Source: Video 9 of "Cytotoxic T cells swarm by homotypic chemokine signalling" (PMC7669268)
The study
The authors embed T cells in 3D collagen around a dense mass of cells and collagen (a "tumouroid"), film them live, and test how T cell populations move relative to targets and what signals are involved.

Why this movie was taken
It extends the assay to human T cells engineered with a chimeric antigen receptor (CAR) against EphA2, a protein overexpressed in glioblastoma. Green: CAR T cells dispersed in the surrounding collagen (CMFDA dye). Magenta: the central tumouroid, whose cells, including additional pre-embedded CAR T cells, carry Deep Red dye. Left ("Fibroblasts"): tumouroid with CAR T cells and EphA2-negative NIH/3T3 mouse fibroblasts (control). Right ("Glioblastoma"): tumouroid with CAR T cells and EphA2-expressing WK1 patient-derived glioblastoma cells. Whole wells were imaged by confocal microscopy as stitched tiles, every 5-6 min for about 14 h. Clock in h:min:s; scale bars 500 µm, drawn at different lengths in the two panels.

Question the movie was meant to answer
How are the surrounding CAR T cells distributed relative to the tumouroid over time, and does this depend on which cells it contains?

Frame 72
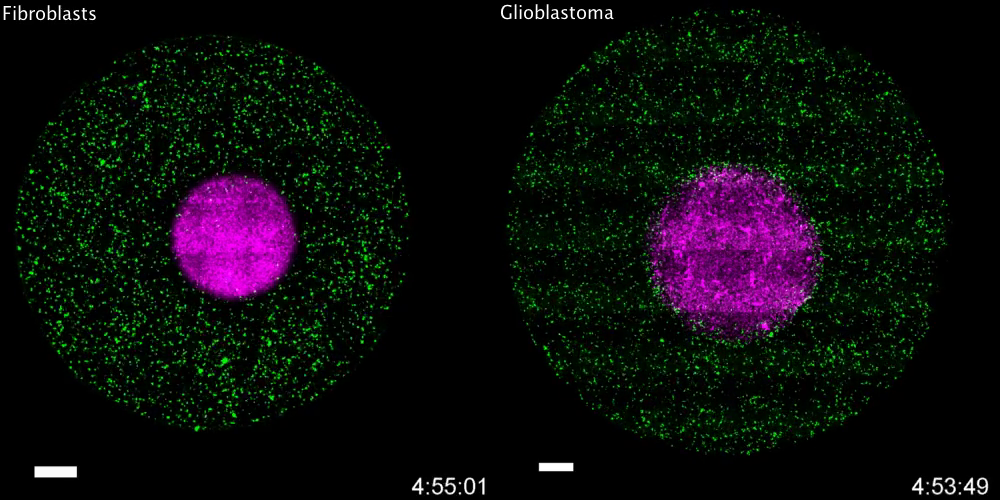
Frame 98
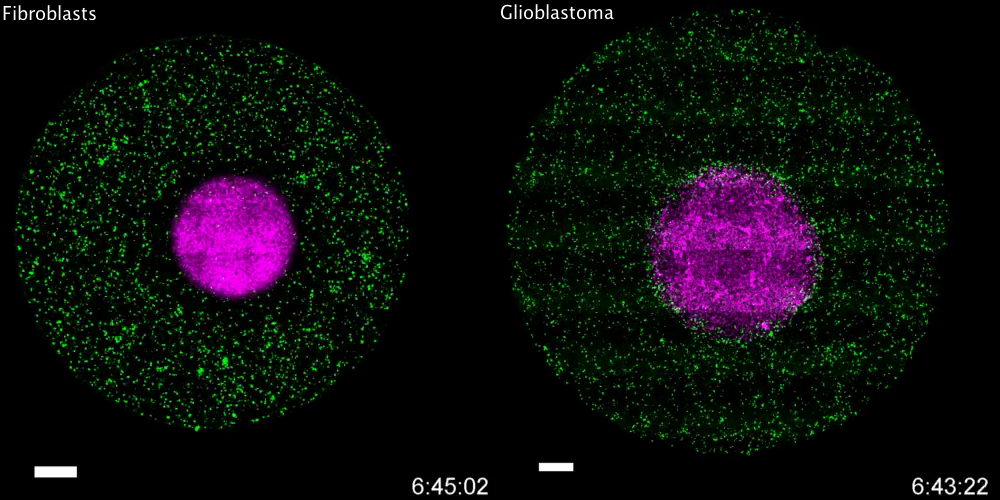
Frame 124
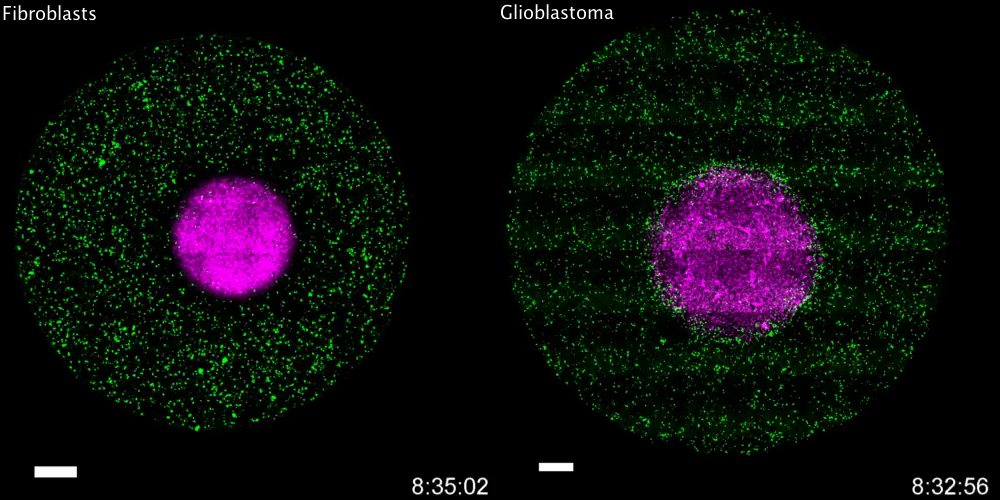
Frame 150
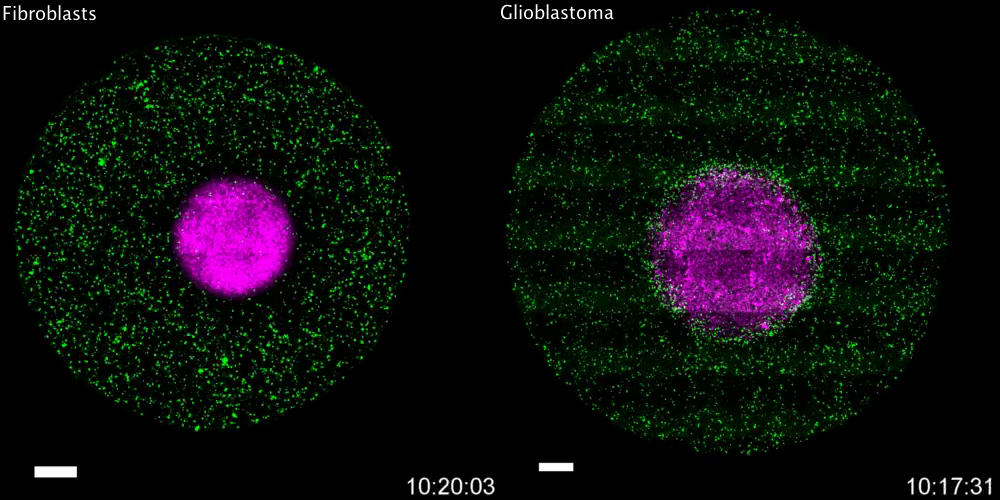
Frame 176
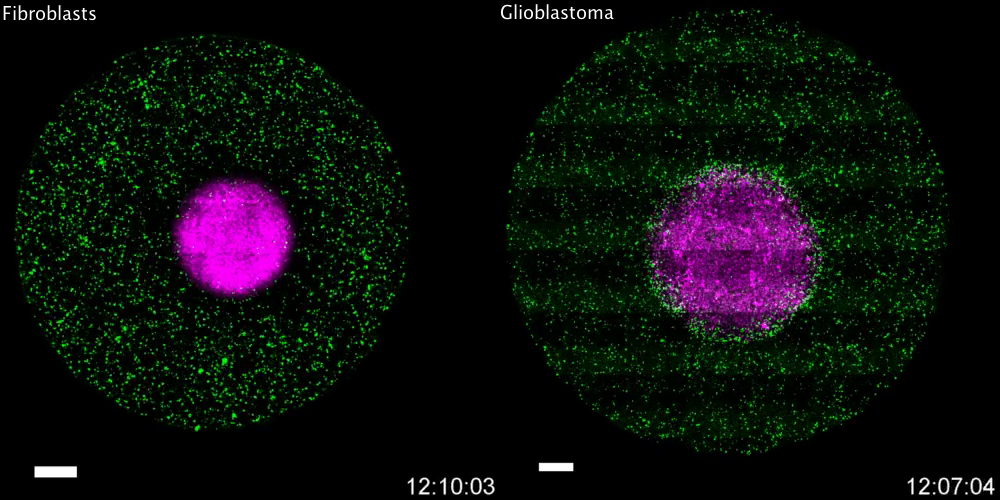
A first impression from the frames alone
A T cell-poor halo forms around the EphA2-negative fibroblast mass. Lack of recruitment predicts an unchanged random distribution, but here the control border loses CAR T cells. The surround is populated almost up to the edge at the start. It is visibly sparser by about 6:45 and stays sparse to the end. The earlier measurements put the halo at several hundred µm, while the border retreats only about 90 µm, slow-moving signals shift inward by less than 20 µm, and nearby moves lean slightly outward (about 53%). Border retreat alone therefore seems too small. Guesses include a fibroblast-derived repellent, collagen too dense to enter, fibre tracks that carry cells away, or cells shifting out of the focal plane. If real, the control is not neutral, and part of the contrast between wells could be stromal exclusion.

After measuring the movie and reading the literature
T cells thin out around control fibroblast mass
In the one control well filmed, the gel within about 0.2 mm of a shrinking fibroblast mass lost about an eighth of its visible T cells (a fifth relative to distant gel), a change the authors' own graph also shows but their text does not mention; its cause is untested.

The tests that would establish a cause (full-depth counts, collagen imaging, a cell-free plug, a contraction inhibitor, a second fibroblast well) cannot be run from this movie. What follows establishes a modest thinning in one well, not why it happens.

If surrounding CAR T cells were indifferent to EphA2-negative fibroblasts, density beside the mass should stay level. Instead visible cells 20-220 µm from the initial edge go from 94 to 82 per frame, while distant gel rises from 425 to 465. The near/far ratio is 0.80 (0.71-0.88), with 11 of 12 sectors agreeing and 5 of 5 detection thresholds giving the same direction. Farther out, 220-420 µm, only intensity is resolved; counts are not. The halo looks stronger than it is because bright spots disappear most, total counts within 1160 µm hardly change, and a shallow deficit exists from the start.

The same measurement finds recruitment at the glioblastoma mass and no deficit in 2 of 2 other non-recruiting controls, IgG beads and non-cognate lymphoma. A dense mass in collagen therefore does not by itself make a halo. The fibroblast mass differs in retreating about 96 µm and pulling nearby slow structures inward by about 15 µm.

I favour collagen remodelling by the contracting mass with poor refilling, at about 35%. Evidence against it is real: the halo stops deepening by about 8 h although retreat continues, and their step changes correlate at only 0.21. Cell displacements lean outward, and by a flux estimate about 23 µm would be enough (inference), so small motions are not a paradox. But near the border the lean is not significantly above the bead control (33±12 versus 12±9 µm), and it is equally present 1 mm away. That speaks against a border-acting repellent. Focus loss or dimming is the chief rival, since the whole-well Methods describe single images.

The authors' plots already contain the phenomenon. Their fibroblast swarming index slides from about +0.05 through zero near 5-6 h to about -0.05, and their kymograph shows the populated zone retreating. Negative values are anti-swarming by their definition. The text reports only that no recruitment was observed, and Figure 6 supplement 1 adds nothing on this point. Exclusion of T cells from fibroblast-made or dense collagen is known, as is spheroid contraction of collagen.

The conclusion that glioblastoma recruits is untouched: its border intensity rises about 2.5-fold relative to far gel. The fair correction is that this control well is mildly negative, not neutral.

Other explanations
1. Focal-plane shift or dimming near the mass (about 25% as main cause; likely contributes). For: whole-well Methods describe one image per 5-6 min, no z-stack stated, 10x/0.30 dry lens; the brightest spots fall most (near/far 0.53 at threshold 100 vs 0.82 at threshold 10). Against: counts fall at every threshold, and mean spot brightness changes little (x0.91-1.01). Needs a z-stack.
2. Diffusible repellent from 3T3 or embedded cells (about 12%). For: outward lean. Against: no decay with distance and none resolved at the edge. Needs conditioned medium.
3. Random capture or inward carriage at the retreating margin (about 13%). For: low-threshold spots inside 760 µm rise from about 40 to 51, close to the number lost. Against: possible dye crosstalk there; the paper's no-attraction simulation stays at M about 0.
4. Well-wide outward drift, e.g. towards the rim (about 15%). For: lean is uniform out to 1 mm; slow structures do not move there, so gel drift is not the reason. Against: loss is deepest at the border.
Stage drift and whole-frame display scaling do not explain it: the centre is fixed and raw near counts fall while far counts rise.

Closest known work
Nearest: PMC7669268 itself (opened): same well, decline plotted in Fig. 6H-I and not discussed. Left as new: only the ring-by-ring size, time course and comparison with controls, not the phenomenon.
PMC11292204 (passages opened): fibroblasts with malignant cells in collagen gels make dense ECM that impedes CAR T infiltration; blocked entry, not live thinning of a populated surround.
PMC4600956 (passages opened): CD8 T cells are fewer and slower in dense collagen of human tumours; tissue slices, no onset seen.
PMC11069407 (passages opened): spheroids contract surrounding collagen; no T cells.
PMC3287213: not in the open collection, not read.
PMC8416057 (search abstract only): dense collagen impairs human CTL motility.

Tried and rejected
Stage drift: centre stable. Single-threshold artefact: same direction at 5 of 5 thresholds. Generic edge effect of any mass: absent in 2 of 2 controls. Border-localised repulsion: not supported, lean is uniform to 1 mm and not significantly above IgG near the border. My earlier reading that the loss begins when contraction begins: dropped, since the edge retreats steadily from the start and step changes correlate only 0.21. Whitening of spots near the mass as dye transfer: present from the first frames and confounded by video colour compression, not pursued. A check returned no output and was replaced by a check. Repellent search gave nothing relevant.

